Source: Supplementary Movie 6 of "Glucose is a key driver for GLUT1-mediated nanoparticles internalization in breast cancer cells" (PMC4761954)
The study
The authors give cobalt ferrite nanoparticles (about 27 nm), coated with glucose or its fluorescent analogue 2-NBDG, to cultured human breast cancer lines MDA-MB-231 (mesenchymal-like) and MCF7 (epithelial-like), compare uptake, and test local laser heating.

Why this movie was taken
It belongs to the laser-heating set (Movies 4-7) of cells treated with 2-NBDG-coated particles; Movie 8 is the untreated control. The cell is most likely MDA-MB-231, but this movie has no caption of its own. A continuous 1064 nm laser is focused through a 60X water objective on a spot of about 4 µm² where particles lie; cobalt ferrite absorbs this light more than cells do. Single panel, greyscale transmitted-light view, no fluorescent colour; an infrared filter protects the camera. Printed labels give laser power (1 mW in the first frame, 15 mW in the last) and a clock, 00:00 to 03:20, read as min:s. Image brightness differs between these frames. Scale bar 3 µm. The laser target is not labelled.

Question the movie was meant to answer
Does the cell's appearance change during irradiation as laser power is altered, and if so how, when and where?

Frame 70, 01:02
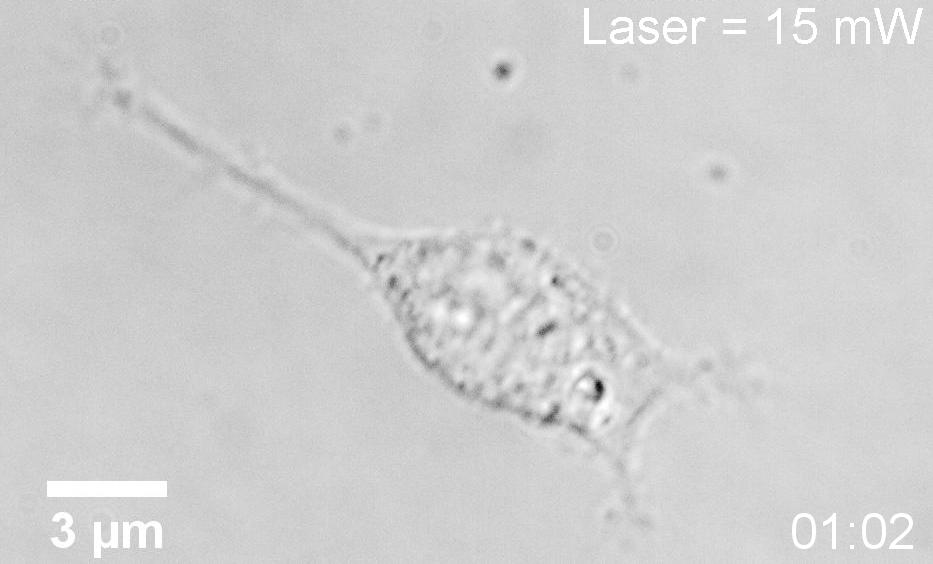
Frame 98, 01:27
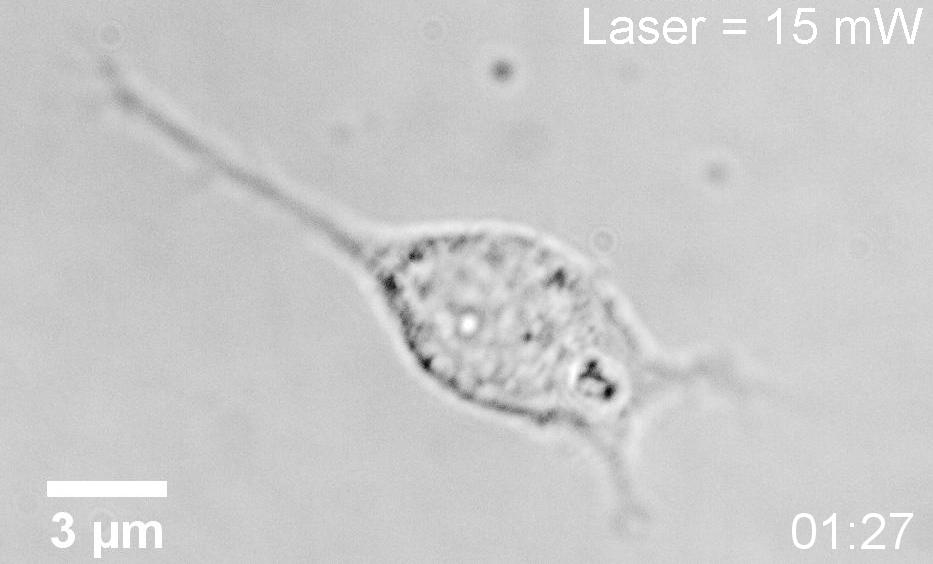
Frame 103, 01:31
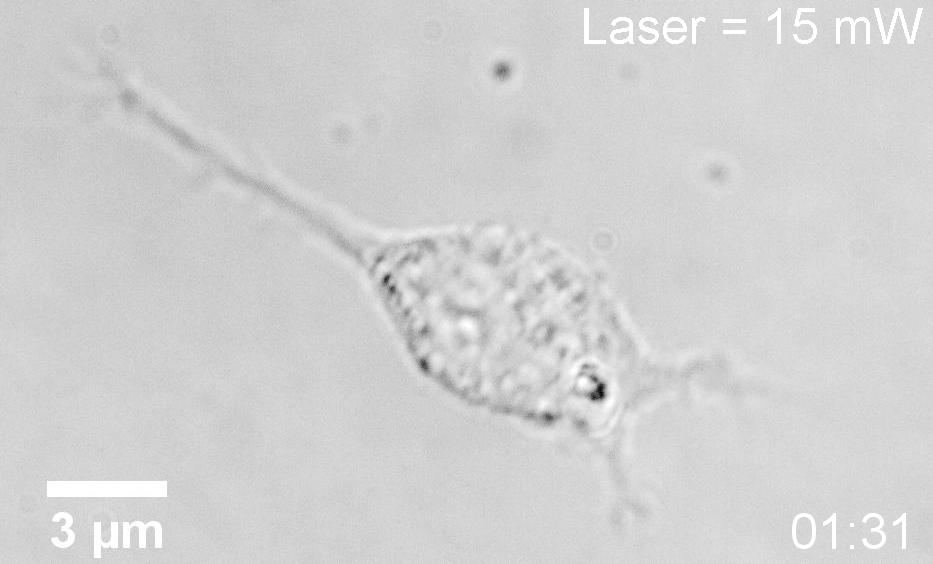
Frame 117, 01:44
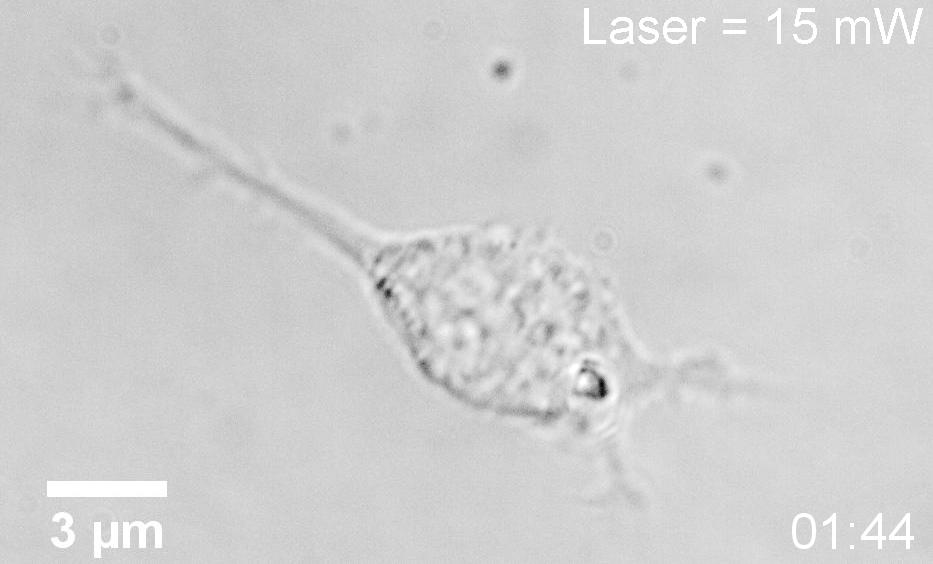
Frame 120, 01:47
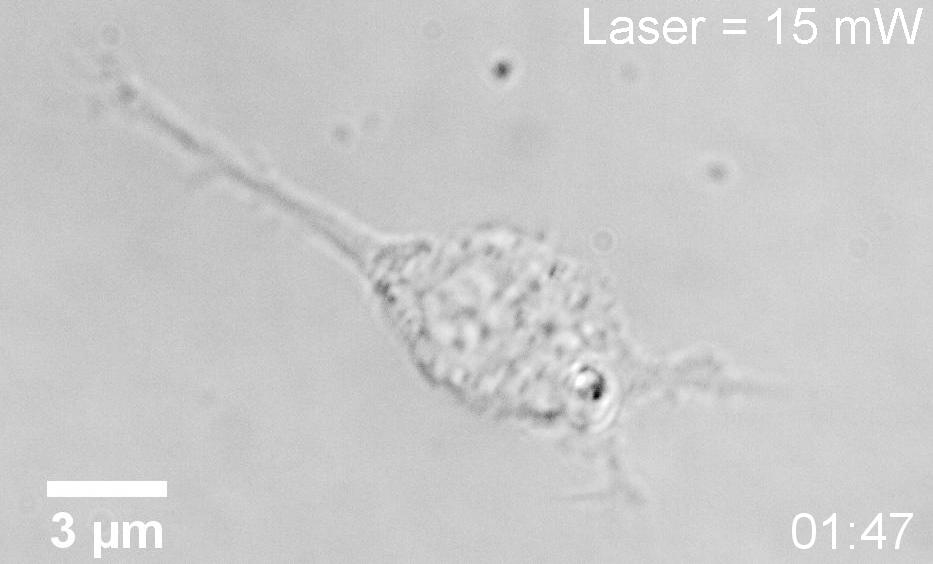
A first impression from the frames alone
The thin web between the short extensions may be lost well before the extensions visibly withdraw. Frames: from 00:39 to about 01:13 a concave margin spans the two short extensions and a straight oblique shoulder joins the body to the upper one. By 01:47-01:54 the body edge there is convex, the concave margin is no longer seen, and the extensions seem to root directly beside the target. The notes put the fading shoulder down to focus, but at 01:54-02:06 specks are again sharp and the web does not return. Inference: a thin lamella next to the target may have withdrawn first, which would date the local shape response to roughly 01:13-01:54 and place it closest to the beam. The focal plane still differs between these views, so this is a re-reading to be tested.

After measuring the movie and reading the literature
Thin cell edge near laser target pulls back
In one particle-treated cell (1 of 1 with such a margin) under a focused infrared laser, a thin sheet of cell margin near the laser target pulled back over about half a minute, one neighbouring extension shortening with it and the other only afterwards, but whether heating caused this was not tested.

What is missing comes first. No particle-loaded cell was filmed without high laser power, so the cause of this change cannot be tested. A test of whether the change was local failed in 5 of 6 frame pairs spanning it: stretches of outline far from the target shifted as much as the web. Only frames 84 to 117 set the web apart (15.0 against at most 7.5 px), and that pair is not the best focus match. Shift did not fall steadily with distance from the target.

The event itself is real in the one cell that has such a web (1 of 1). A dark speck outside the cell serves as a focus gauge. Frames 70 and 141 have nearly the same speck profile, and 83 and 166 a similar one, yet the earlier views show a concave margin and straight shoulder, and the later ones extensions rooted beside the target and a convex edge. Frames 99, 103 and 117 show intermediate stages, and the shrinking margin is visible in other planes too.

The web was steady from frame 56 to 83 (within about 2 px). It moved inward 12-14 px between 84 and 117 and hardly at all from 120 to 141. Withdrawal began at about 01:14-01:28 and was mostly over by 01:44-01:47, with the label constant at 15 mW. Focus error of up to about 4 px means the onset is less secure than the total change.

The proposed order is half right. The lower extension shortens together with the web (tip y 563, 538, 515 at frames 84, 99, 117); only the upper one waits until after frame 128.

Heating remains plausible: the body at the target changes in the same period, and the one untreated cell is still at 15 mW, though it has no such web. A whole-cell shape change appearing first in the thinnest margin, or ordinary lamella turnover, fits about as well. Three other treated movies (4, 5, 7) have no comparable web, so none repeats it. Near-target motion exceeded far motion in Movie 5, was mixed in Movie 4 and was unclear in Movie 7.

The paper reports contour changes and contractions for Movies 4-7; Figure 7 does not show this cell, and Supplementary Fig. 8 was unavailable. The nearest paper opened, PMC9954793, describes near-infrared retraction in static cells without particles. What is left as new is a dated sequence in one cell. Micrometre values are doubtful because the printed bar makes the cell body about 6 um long.

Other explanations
1. Focus artefact, about 7%. For: planes change repeatedly between frames 68 and 119, and matching error is up to about 4 px. Against: pairs 70/141 and 83/166, and stages at 99, 103, 117. Height change of the lamella relative to the speck is not excluded.
2. Drift or display scaling, under 3%. Speck fixed within 1-3 px to frame 201.
3. Whole-cell shape change, showing first in the thinnest margin: about 40%. For: distant stretches reach similar shifts in most pairs; top edge in 2-3 px, later lower-left outward. Against: 84 to 117, web 15.0 vs far maximum 7.5.
4. Spontaneous lamella turnover: about 30%; no baseline long enough to exclude it.
5. Optical force, bubble or particle motion pulling the edge: about 10%, untested.
Rivals 3-5 concern cause and overlap with each other and with heating.

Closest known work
Nearest opened: PMC9954793 (by passages). Same: focused near-infrared laser near a fibroblast or neuron edge, with a tendency to retraction in static cells. Differs: 976/810 nm, no particles, spot 5 um outside the edge, tens of minutes, and advance in active cells. Left as new: only the timing and order of web and extension loss in one particle-treated cell.
PMC4761954 (source, by passages; Fig. 7): general contour change, no local timing in what was read.
PMC8921355 (review, by passages): local heat activates actomyosin, causes blebs towards heat in mitotic HeLa, guides or repels neurites; cites 1064 nm-heated aluminium aggregates as a cell heater. No lamella loss beside internal particles in the passages read.
PMC4645119 (not opened, abstract opening): local heat makes neurites grow, opposite direction.
PMC4167701 (not opened, abstract opening): lamellipodium advance and retraction beside filopodia; supports spontaneous turnover.

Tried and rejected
First speck tracker locked on the wrong object and insets in a check were misplaced; replaced by a check. Ray crossings for body controls were unstable; replaced by outline distances. Single-plane kymographs were unreliable at focus steps; their 4 px upper-edge shift in frames 45-67 was not reproduced by outlines of 56-83 (within about 2.2 px). My earlier claim that movement was greatest on the target side was withdrawn after a check. Searches 26-32 and 36-38 found no lamella loss beside a heated particle cluster, in titles and abstracts only.

